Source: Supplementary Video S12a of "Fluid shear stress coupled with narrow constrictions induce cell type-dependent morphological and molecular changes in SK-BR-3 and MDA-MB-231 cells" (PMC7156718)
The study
The authors built microchannels as a minimal model of the blood microcirculation, pushed human breast cancer cells (epithelial-like SK-BR-3 or mesenchymal-like MDA-MB-231) through them under controlled pressure, and examined the cells' motion, shape, DNA damage response and gene expression.

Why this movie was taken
It is one of four example movies of MDA-MB-231 cells, one per channel design. This one is the "Confined" design without constrictions: a straight channel 420 µm long, 26 µm wide and 15 µm high; suspended cells are about 15 µm in diameter. Applied pressure is 10 kPa. Transmitted-light view, no fluorescent marker, single panel; the channel runs horizontally, and channel walls are coated with non-adhesive PLL-g-PEG. Acquired at 100 frames per second; the printed clock runs from 0.00 to 4.24 s. The file has more frames than distinct images, so some are repeats. Scale bar 20 µm. The flow direction is not stated.

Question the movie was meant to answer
How does a cell move along a confined channel without constrictions under this pressure, how long does it take, and does its shape change?

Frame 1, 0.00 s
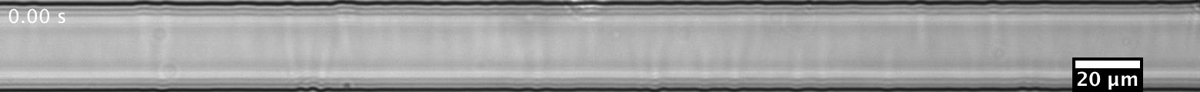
The system is a single tumour cell in transit through a vessel-like passage, a stripped-down version of a circulating breast cancer cell entering the microcirculation. MDA-MB-231 cells are mesenchymal-like. Once suspended, such cells round up, and their resistance to deformation comes mainly from the actomyosin cortex, intermediate filaments such as vimentin, and the large, comparatively stiff nucleus. Here a cell of about 15 µm meets a channel 15 µm high but 26 µm wide, so it should just about fill the height while leaving fluid gaps at its sides. PLL-g-PEG coating suppresses adhesion, so the cell should be carried passively by the 10 kPa-driven flow, slowed by wall friction and drag in the thin films above and below it. Crawling is far too slow to matter over four seconds. The experiment asks how fast the cell travels, whether its speed is steady, and whether this mild confinement changes its shape when no constriction forces the nucleus to squeeze.

At 0.00 s no cell is recognisable in the imaged stretch: the lumen is uniform between its walls, and the close-up shows no cell outline or granular cytoplasm. This is the cell-free baseline. Clear medium carries no tracer, so flow and its direction cannot be read yet.

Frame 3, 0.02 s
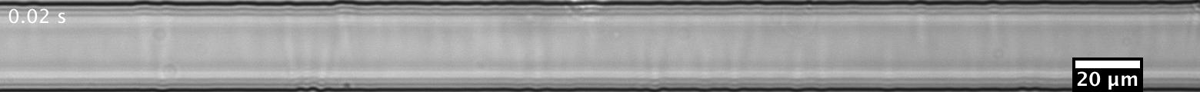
The channel is still waiting for its cell. Over these 0.02 s no MDA-MB-231 cell enters the imaged stretch, and the lumen shows neither a rounded outline nor granular cytoplasm. The faint differences in the close-up are no larger than background flicker, and the small marks along the walls stay where they were, so they belong to the channel rather than to anything carried by the medium.

This does not mean the medium is still. Under 10 kPa it is probably already flowing, but clear fluid gives no contrast to show it. Cells in a dilute suspension reach a channel one at a time and at irregular intervals, so an empty stretch is expected between arrivals. Transit time can be counted only once a cell's leading edge appears, and its direction of travel will then show which way the flow runs.

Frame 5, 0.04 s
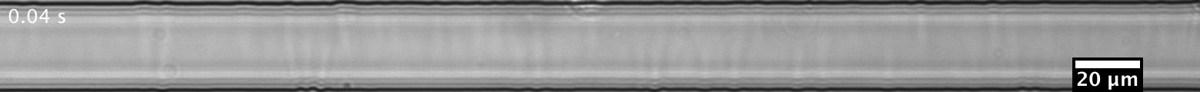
No MDA-MB-231 cell has reached the imaged stretch by 0.04 s, so the system is still a medium-filled channel with nothing in transit. The one faint mark in the lumen close-up stays essentially in place between the two times. It is also far too small and weak to be a 15 µm cell, which would take up more than half of the channel's width and refract light strongly at its edge. It is therefore probably a feature of the channel itself.

Flow speed and direction remain unreadable, and cell shape cannot yet be assessed. The empty lumen does show that no cell is lodged in this stretch, so the first cell to arrive should meet only the resistance of the channel and medium here, without a stalled neighbour ahead of it.

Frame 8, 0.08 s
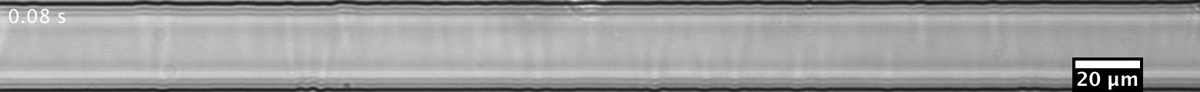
A tumour cell is probably just reaching the imaged stretch. At 0.08 s a faint, bright curved rim appears at the end of the channel farthest from the scale bar, where the lumen was clear up to 0.06 s. A rounded cell's leading edge would look like this, because the cell body refracts transmitted light and throws a bright fringe ahead of it. The rest of the lumen is still empty, and its faint marks have not travelled.

With only a sliver in view at one time point, a passing brightness fluctuation cannot be excluded. If it is the cell, the flow carries it from this end toward the scale-bar end, and its transit through the visible stretch starts at about 0.08 s. Neither its speed nor its shape can be judged yet. A rim that advances and is followed by granular cytoplasm would confirm the arrival.

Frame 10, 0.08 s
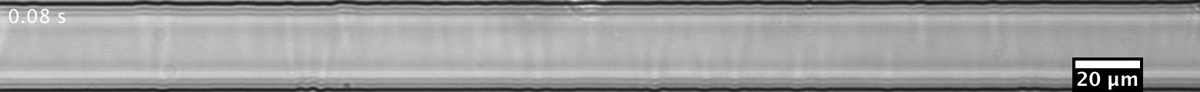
The cell-and-channel system has not advanced. Both images carry the same 0.08 s clock and look the same, so this is almost certainly one exposure shown twice. The faint bright rim at the end farthest from the scale bar holding its position therefore does not mean that an MDA-MB-231 cell has stalled or stuck to the wall there, and it gives no independent support for an arrival.

My reading of the rim as a cell's leading edge remains provisional: no granular cytoplasm or closed outline lies behind it, and the rest of the lumen is still free of cells. Flow direction, speed and shape are still unmeasured. The next distinct exposure should separate the possibilities, because a cell carried by the 10 kPa-driven flow should push its front further into the channel, whereas a brightness fluctuation should fade.

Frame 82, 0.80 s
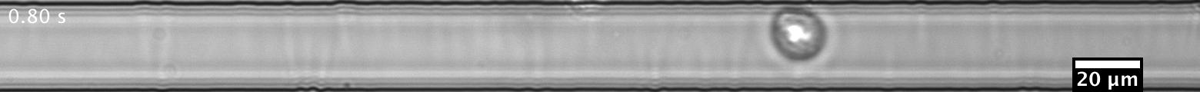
A single MDA-MB-231 cell is being carried along the channel and turning as it goes. Its closed outline and granular interior follow the rim seen at 0.08 s, so that rim was its leading edge, and the flow runs toward the scale-bar end. It averages about 360 µm/s and never stops, but its pace drifts between about 320 and 390 µm/s. It is slowest when its centre lies closest to the neighbouring side wall and faster when it sits 1 to 1.5 µm further out, as expected if wall shear and drag help set its speed.

The cell is about 17 µm across and slightly lopsided, with a long axis 5 to 17% longer than the short one. Its outline and bright interior patch turn together, making nearly one revolution from 0.20 to 0.80 s, so this is mainly a rotating cell rather than one stretched by the flow. The side facing the open channel moves forward, the sense that faster flow on that side would impose. Its rim turns at only about a quarter of its travel speed, so it slides more than it rolls along the side wall. Its footprint exceeds the 15 µm height, so it is probably slightly flattened between floor and roof, though this view cannot show that. Its speed is well below what 10 kPa across this channel alone should drive, so pressure is probably lost elsewhere, perhaps with some wall friction.

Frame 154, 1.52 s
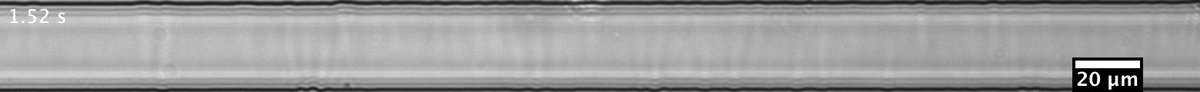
The MDA-MB-231 cell has completed its passage, and the channel is again filled with medium. After 0.80 s it kept the same lane near one side wall, slowed to about 340 µm/s near 0.9 s and then sped up again. Its last trace left the imaged stretch at about 1.16 s, so it crossed some 375 µm in about 1.1 s. It was still turning as it went, about another quarter turn by 1.00 s, with the same slightly lopsided outline. It neither arrested nor became progressively longer, as expected where no constriction squeezes the nucleus.

The walls keep their old marks, with no visible residue where the cell rode, which fits passive carriage past a non-adhesive coating. From about 1.22 s one barely visible, micrometre-scale speck follows near the channel's midline, first at about 365 µm/s and then faster after about 1.45 s. It is far too small to be a cell, and whether it is debris or a cell fragment cannot be told. It does show that the medium is still flowing the same way. No second cell follows by 1.52 s.

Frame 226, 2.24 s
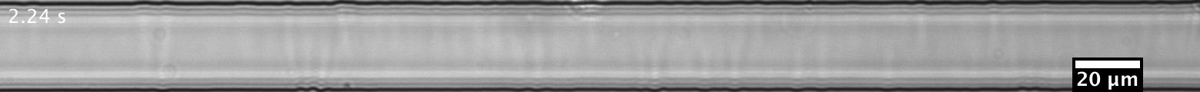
The channel remains between cells, with no second MDA-MB-231 cell in transit at any time from 1.52 to 2.24 s, but the medium is visibly moving. The faint speck that followed the cell speeds up from roughly 500 to about 560 µm/s before leaving near 2.0 s. A second one, in the half of the channel opposite the cell's old lane, crosses at about 880 µm/s between about 1.7 and 2.0 s. Both are barely above background and far too small to be cells, so they serve only as chance tracers.

Their speeds show that fluid can run at least about 0.9 mm/s here, some 2.5 times the cell's pace. Either the cell lagged the fluid because of drag near the floor, roof and side wall, or the flow quickened once the cell no longer blocked much of the passage. The specks' depths are unknown, so their difference in speed may only reflect how close each ran to floor or roof. The fixed rings and wall marks are unchanged, and the cell left no visible residue, although thin membrane remnants would escape transmitted light.

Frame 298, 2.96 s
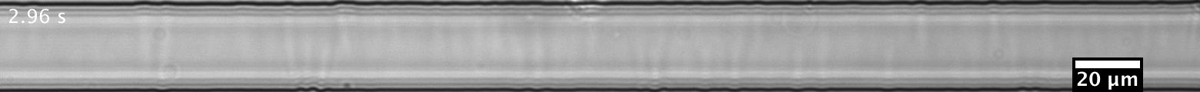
The channel is still between cells. No MDA-MB-231 cell enters, crosses or leaves from 2.24 to 2.96 s, so arrivals are too sparse here for cells to meet or push one another, and the first cell's speed reflected its own interaction with the flow and walls. No further small speck can be made out in the medium either, so the flow loses its chance tracers and cannot be read in this interval.

The faint ring near the scale-bar end and the marks along the walls stay in place, so neither is drifting debris. Nothing has visibly built up on the walls, as expected for a non-adhesive coating, though with no further cell this is not a new test of adhesion. Speed and shape still rest on one passage.

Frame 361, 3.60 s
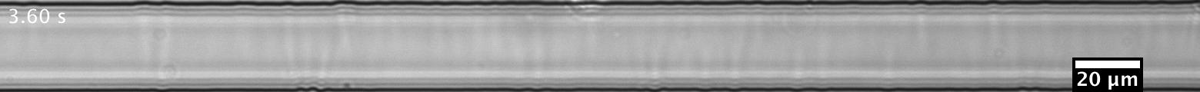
The channel is still between cells. No MDA-MB-231 cell, large or small, passes at any time from 2.96 to 3.60 s, and the lumen looks as it did before. With one arrival so far, delivery of suspended cells to this entrance, and not anything in the straight channel, sets how often it is used.

The faint rings in the lumen and the wall marks hold their places, and their slight changes in clarity are background flicker. No cell or visible fragment is retained more than two seconds after the first cell left, which is consistent with a clean, non-adhesive passage. No small speck is seen drifting by, so whether the flow continues at the same rate is hidden, and this interval adds nothing on speed or shape.

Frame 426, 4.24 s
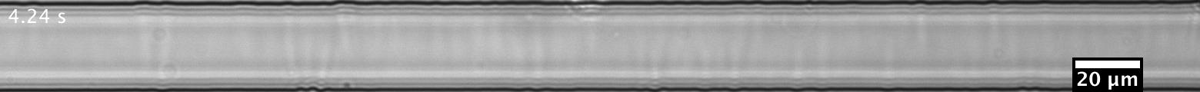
The channel at 4.24 s is as it was at the start, filled with medium and holding no MDA-MB-231 cell. None has passed since 3.60 s. The faint rings and wall marks stay in place, so nothing cell-sized was left behind or has built up.

The evidence up to this time rests on one passage. That cell crossed the imaged 375 µm in about 1.1 s, and at its mean of about 360 µm/s it would take roughly 1.2 s for the full 420 µm. It kept a nearly round, slightly lopsided outline while turning more than once, probably because the 26 µm width left its cortex and nucleus room. Flattening against the 15 µm height could not be seen. Its pace varied by about a tenth either way without arrest, which fits passive carriage with little adhesion and a changing distance from the side wall. One cell cannot show how much transit varies between cells, and DNA damage or gene expression cannot be read here.

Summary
This system carries a suspended breast cancer cell through a vessel-like channel without making it squeeze sideways. In suspension, the cortex, vimentin network and nucleus resist deformation. Here 26 µm of width leaves a cell room at its sides, while 15 µm of height is about its diameter or a little less. The non-adhesive coating should leave flow and wall friction to set its pace.

The channel is empty at first. A cell's leading edge appears at about 0.08 s at the end away from the scale bar, and its last trace leaves at about 1.16 s. It rides nearer one side wall, turning as it goes. Between about 1.2 and 2.0 s two barely visible specks follow, showing that medium still flows. No other cell comes through by 4.24 s. The file itself runs on to 9.26 s, and a second cell crosses from about 7.86 to 9.06 s. No cell-sized residue remains.

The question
The movie answers for two cells. Each is carried passively without arrest. The first averages about 360 µm/s, drifting between about 320 and 390 µm/s, and crosses the imaged 375 µm in about 1.1 s. The second holds about 335 µm/s and takes about 1.2 s. Extrapolated to the full 420 µm, transit is roughly 1.2 to 1.3 s. The first is about 17 µm across and slightly lopsided (long axis 5 to 17% longer), the second about 18 µm and nearly circular; neither is progressively stretched. Both footprints exceed 15 µm, so the cells are probably flattened in height, which this view hides. In the companion movies of constricted channels, cells elongate visibly inside the narrowings. A cell can be held at the first narrowing for more than a second (Type 2) or more than a minute (Type 3), so the smooth passage here goes with the absence of constrictions. Two cells cannot show the spread.

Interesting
First, the first cell makes about one and a quarter turns between 0.20 and 1.00 s, its outline and interior rotating together, while the larger second cell, nearer the midline, turns only about a tenth of a turn over a similar distance. The turning sense fits uneven shear beside a wall. Tighter contact with floor and roof may stop the larger cell from turning, or its more central lane may simply expose it to less uneven shear. I am sure of the rotation, unsure of the cause. Tracking many cells of known size would separate these, and a nuclear label would show whether the nucleus turns with the cell.

Second, the first cell speeds up and slows down with its distance from the side wall, yet it keeps its lane. In most reported cases, deformation-induced lift pushes soft particles toward the channel centre (PMC7570260). Floor and roof contact may hold the cell, or the transit may be too short. Taller channels or softened cortices would test this.

Third, 10 kPa across this channel alone should drive water at roughly 300 to 400 mm/s, but the faster speck moves at only about 0.9 mm/s. The slowness is therefore mostly in the flow itself and not in the cell, so most pressure is probably lost elsewhere. The cell still travels more slowly than that speck, through drag or by blocking the passage. The specks are faint and of unknown depth, so 0.9 mm/s is a lower limit on the peak flow. Tracer beads with and without a cell would settle it and show what shear the cell feels.

